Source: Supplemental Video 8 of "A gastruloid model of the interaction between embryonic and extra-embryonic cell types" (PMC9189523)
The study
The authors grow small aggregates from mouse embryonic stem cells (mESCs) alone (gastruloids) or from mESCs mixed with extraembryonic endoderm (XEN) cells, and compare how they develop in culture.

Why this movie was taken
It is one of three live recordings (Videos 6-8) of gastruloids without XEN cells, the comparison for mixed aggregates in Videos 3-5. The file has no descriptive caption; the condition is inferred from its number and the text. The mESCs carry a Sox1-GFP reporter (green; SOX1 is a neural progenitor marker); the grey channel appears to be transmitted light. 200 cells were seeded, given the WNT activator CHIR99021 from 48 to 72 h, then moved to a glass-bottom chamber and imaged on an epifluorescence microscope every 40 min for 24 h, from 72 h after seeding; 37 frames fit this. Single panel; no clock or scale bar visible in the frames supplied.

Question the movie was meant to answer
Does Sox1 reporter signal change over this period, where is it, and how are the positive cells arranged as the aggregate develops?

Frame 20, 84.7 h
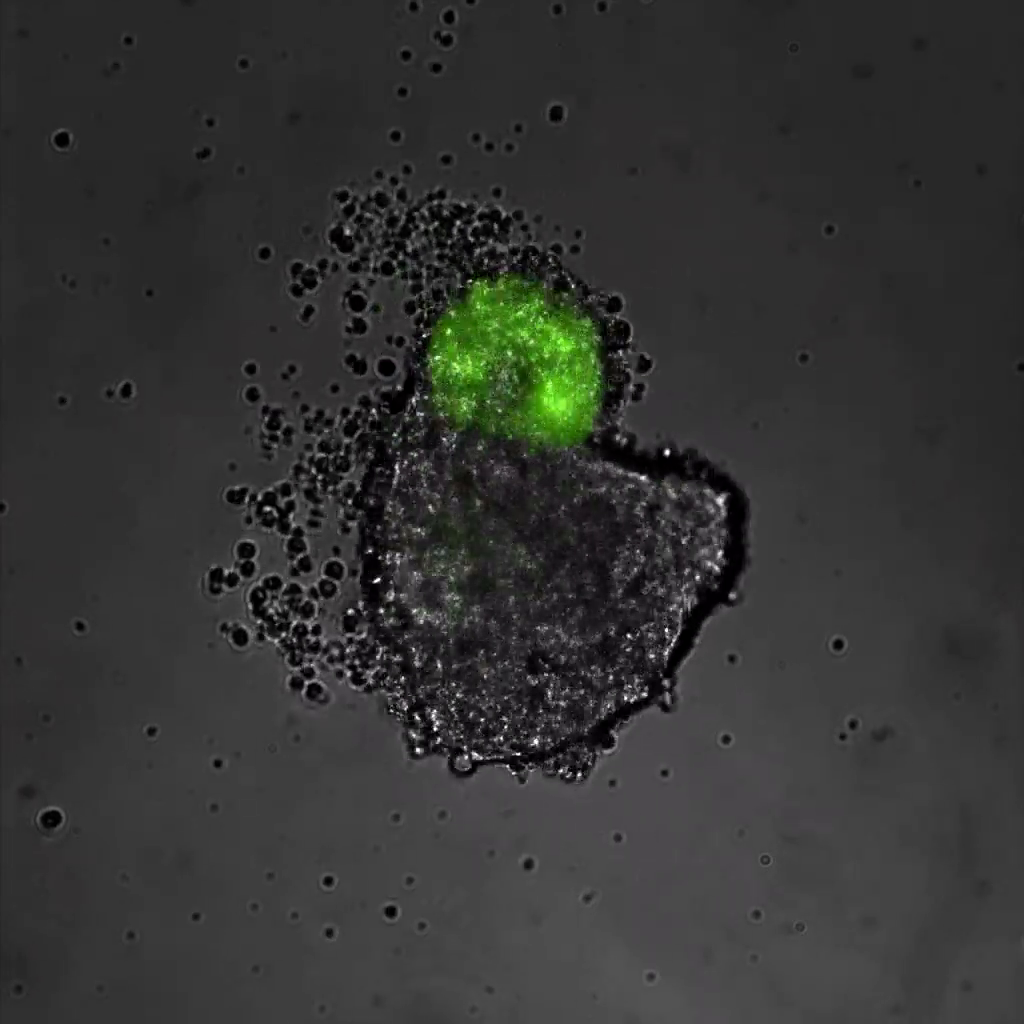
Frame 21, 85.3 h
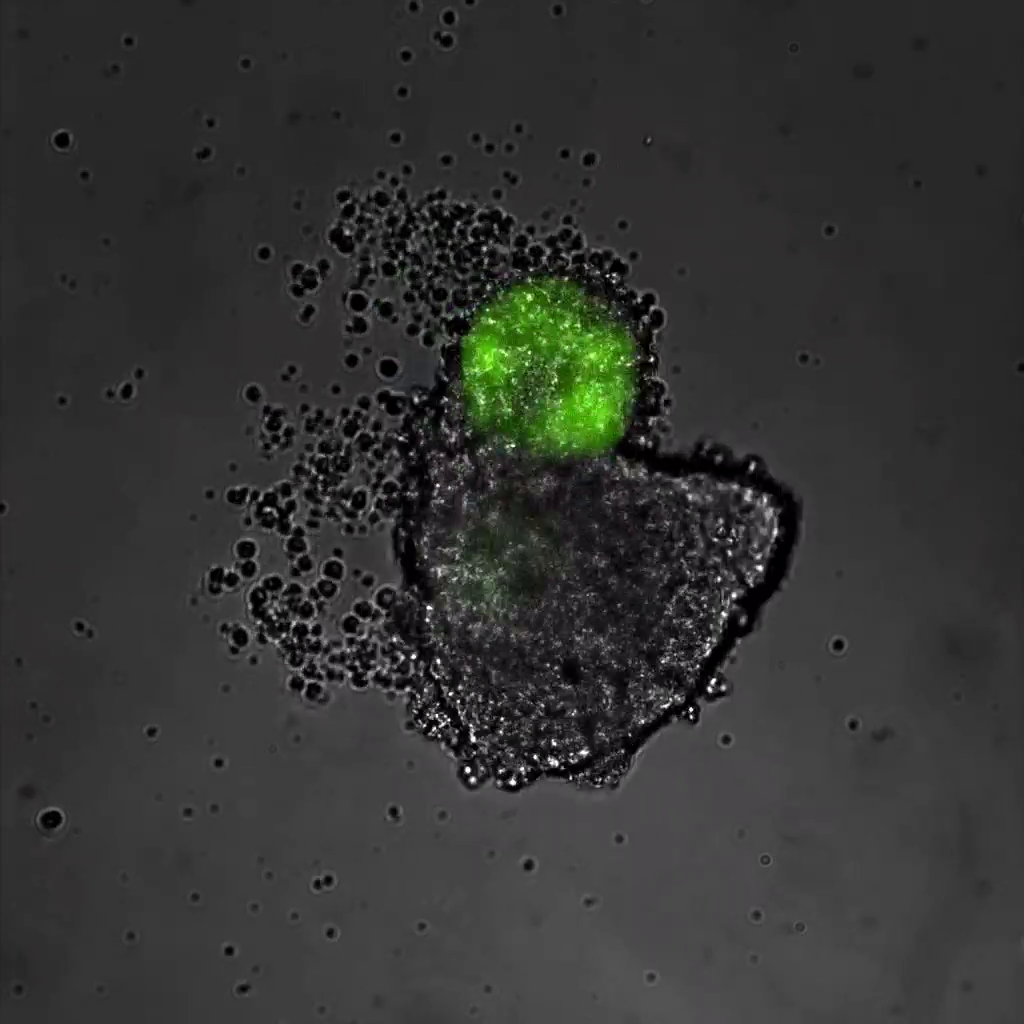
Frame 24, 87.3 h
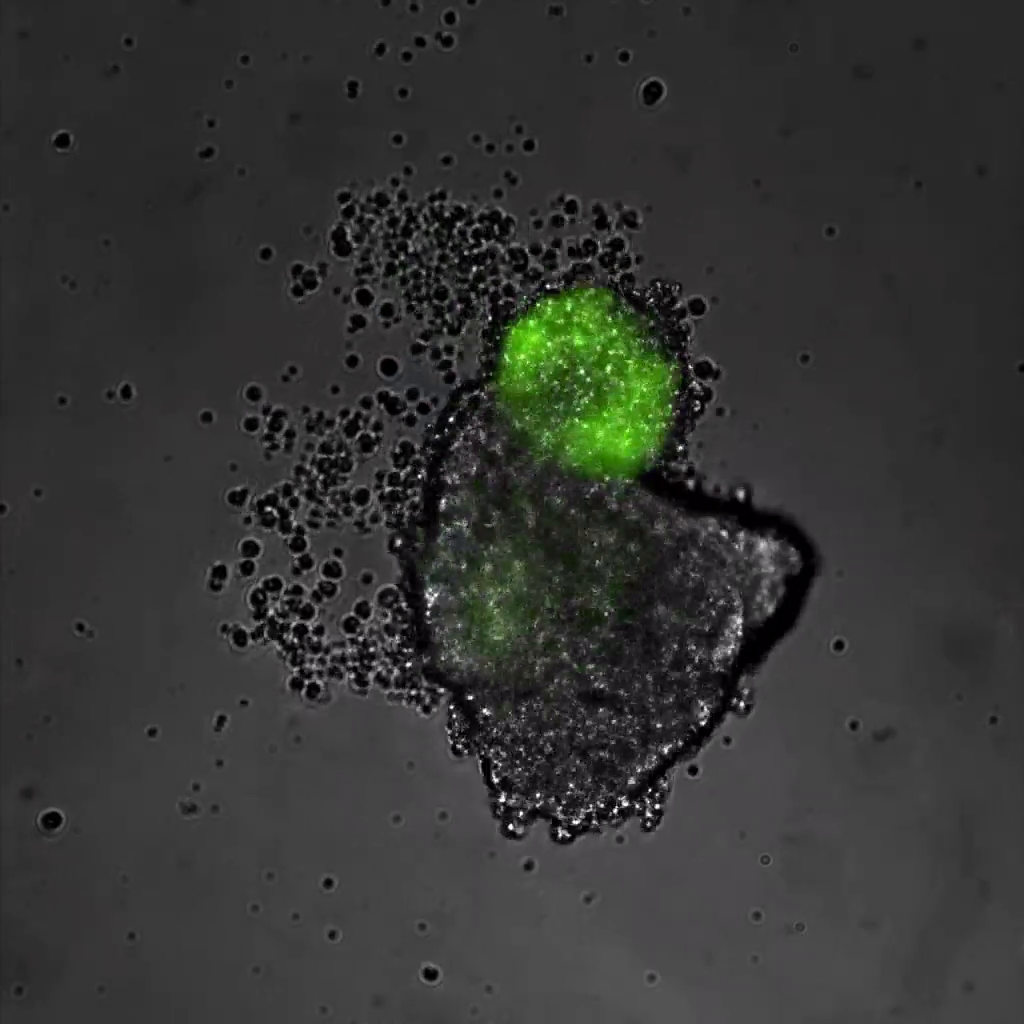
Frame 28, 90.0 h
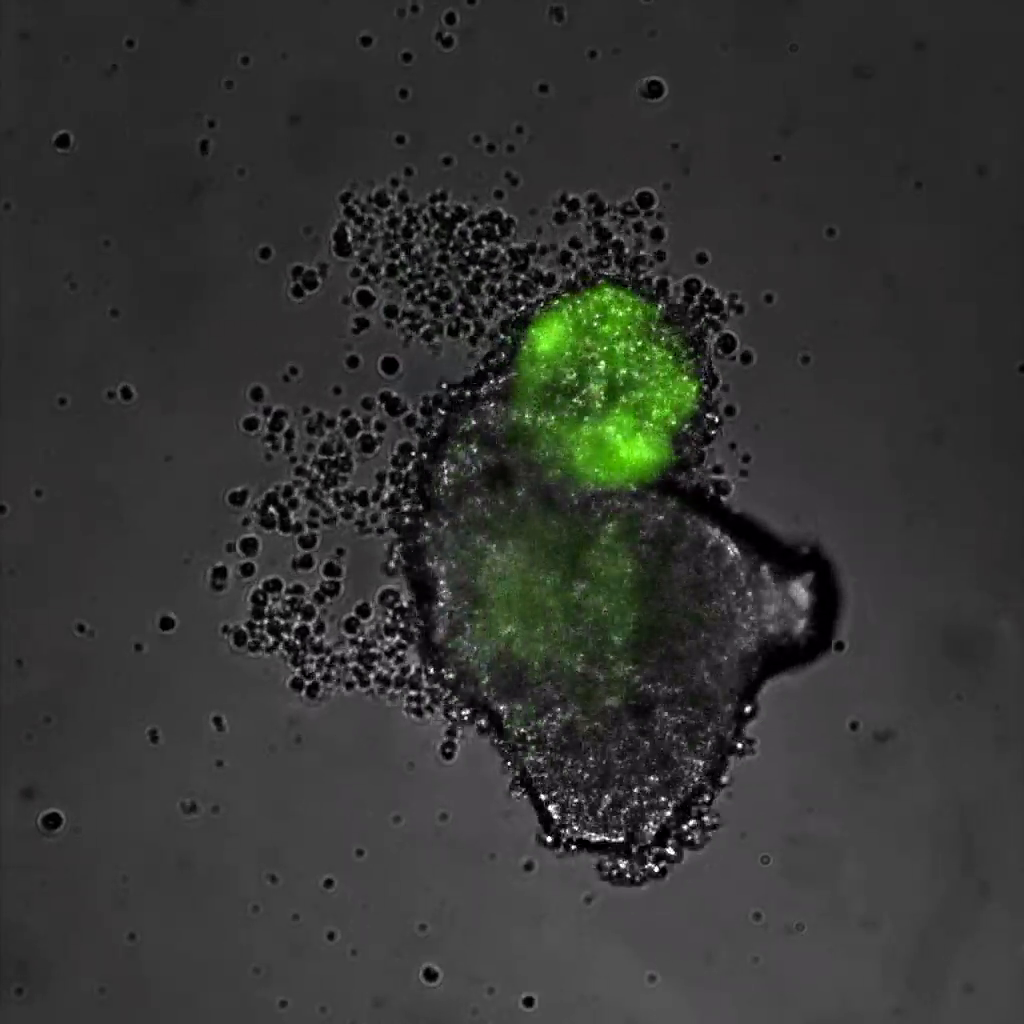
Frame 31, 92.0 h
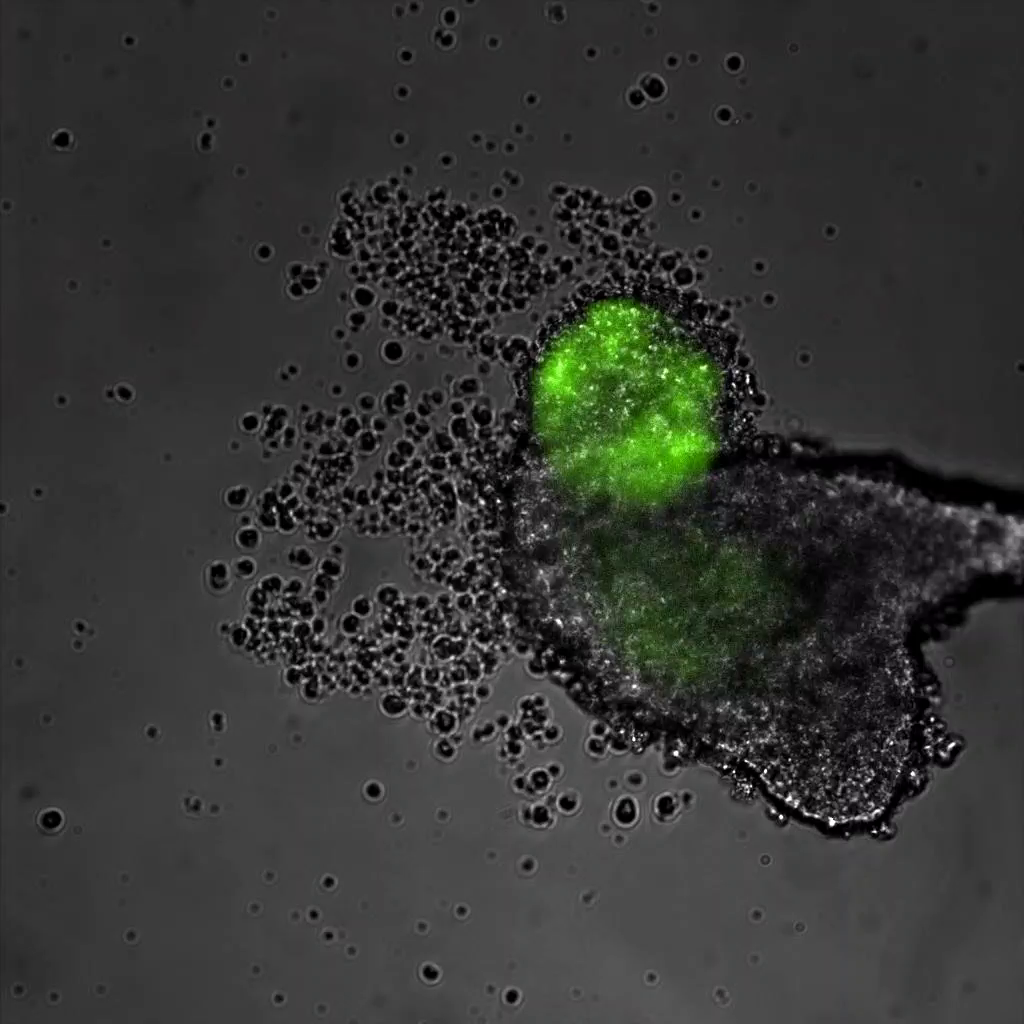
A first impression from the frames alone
A second Sox1-reporter domain appears inside the body, apart from the first neural lobe. Frames: faint reporter appears in the body at 84.0 h, about 12 h after imaging began. It persists, moves with the body tissue, widens across the middle by 88.7-90.0 h and keeps brightening to 96.0 h. A dim band separates it from the lobe until about 94 h. Established knowledge: neuromesodermal-like cells can turn on Sox1 after WNT activation is withdrawn. Inference: the gastruloid may make neural tissue in two separate waves, an early lobe present at the end of the CHIR pulse and a later internal group from body cells, perhaps with different axial identities (anterior-like and trunk-like). A deep positive group coming into focus is the main alternative, and only one aggregate shows it this clearly.

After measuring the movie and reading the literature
A second neural-reporter patch switches on later
In one of three filmed clumps of mouse stem cells without XEN cells, a patch apart from the early glowing neural-marker lobe begins to glow about 12 hours into filming and meets the lobe by about 21 hours; what the patch will become was not tested.

What was not tested comes first: no lineage label, z-stack or axial marker accompanies these films, so where the second group of cells comes from and what it is remain open.

What is seen is clear in this one gastruloid. At 72 h it has a bright Sox1-GFP lobe on a reporter-negative body. Outside the lobe, green stays at 0.9-7.4k counts to frame 18. A patch appears at frame 19 (84.0 h) and climbs from 39k at frame 20 to 614k at frame 28. Green between patch and lobe is at or below background to about 90 h, dim at 91.3 h and filling from 92.7 h, sooner than the reader's 94 h. Brightening is not steady: the sum drops from 614k to 441k at frames 28-31 as the body swings, and rises again after frame 33.

Body cells turning the reporter on is the best reading (about 70%). The lobe gains signal while the patch grows, and body texture is steady. The grown domain would need blur of about 160 px to vanish. But that test does not cover the weak onset patch, scattering was not modelled, the body changes shape at onset, and the dip shows that pose matters. A deep positive group rolling into view keeps about 17%. The black level may also hide an earlier start; a linear fit gives 82.8 h.

Repeat: a detached late domain is seen in 1 of 3 XEN-free gastruloids. Video 6 grows a joined tongue from about 87 h; Video 7 shows none, though its lobe leaves the frame late. Video 4, with XEN by the paper's numbering, gains late domains, one separate to 96 h, over faint earlier green. This is not a rule for gastruloids.

The paper says only that SOX1-positive cells appeared and stayed unorganized, and Fig 1e shows Video 6's lobe and tongue unremarked. NMP and spinal cord dominate its gastruloid cell types, so a spinal-cord-like second domain is a fair guess (about 50%). An anterior lobe is unsupported, and the two 72 h gastruloids of Fig 6a show no lobe.

Nearest print is PMC13623378: one to two neural clusters per gastruloid, sometimes central, in snapshots. Sox1 after Wnt withdrawal is known, as is scarce Sox1 before 72 h. What is left is live timing of two domains in one gastruloid: a new case of a known kind.

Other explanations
1. An already positive deep group comes into view by rolling or focus (about 17%). For: one plane; shape change and beak at frames 17-22; signal dips at frames 28-33 with pose; weak onset patch was not the one simulated; tissue scattering not modelled. Against: 6 h of steady rise to frame 28, body texture steady, blur needed for the grown domain is close to the body's radius by eye.
2. Cells leave the lobe and settle in the body (about 8%). For: single cells unresolved, narrow gap, no tracking. Against: dark gap, lobe signal rising, patch starts by eye at the flank away from the notch.
3. Glare, bleed-through, autofluorescence or display scaling alone (about 5%). Against: dark gap. In Video 7 the same measurement gives at most 13.6k to frame 30 and 21.7k later, well below 614k but not zero.
Alongside any of these: the display black level (background exactly 0, body values negative) may delay apparent onset by an unknown time; and the two domains may be one structure in 3D (about 30%), since the gap fills after 92 h and Video 6 has a joined tongue.

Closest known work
Nearest: PMC13623378 (opened at passages). In 26 gastruloids, one to two distinct clusters of neurally fated cells, occasionally central. Same: two neural clusters, central place. Left as new: the live timing (about 84 h), a first lobe present at 72 h, and the later joining, in one gastruloid.
PMC11607688 (opened at passages): up to 72 h, Sox1 very low, <10% of cells, no obvious anterior neural group. Differs: ends at 72 h; no Sox1 live imaging in the passages read. It cites Rosen et al. for neural trajectories after 72 h, which I did not open.
PMC4144800 (opened at passages): Wnt removal gives Sox1-3 neural cells with posterior identity. Differs: monolayer.
PMC4692741 (opened at passages): Sox1::GFP aggregates at 120 h. Differs: endpoint.
PMC13746981 (opened at passages): monoclonal gastruloids dominated by hindbrain or spinal cord. Differs: between aggregates.
PMC12687332 (opened at passages): medium alters Sox1; spinal-cord-like, not brain-like.
PMC4302915 (opened at passages): no Sox1 reporter there.

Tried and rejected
First lobe segmentation counted lobe fringe as body signal in frames 1-19; discarded there and redone with a lobe contour at 15 counts plus 25 px margin. That mask fails after frame 31, when lobe and domain join. Fine-texture (puncta) test: domain 0.9-1.7 against lobe 2.7-3.6 at frames 20-37, confounded by brightness, so neither for nor against. Cell tracking not attempted. Videos 3 and 5 judged by eye and whole-frame sums. Searches found no live second Sox1 domain; they cover open-access titles and abstracts only.

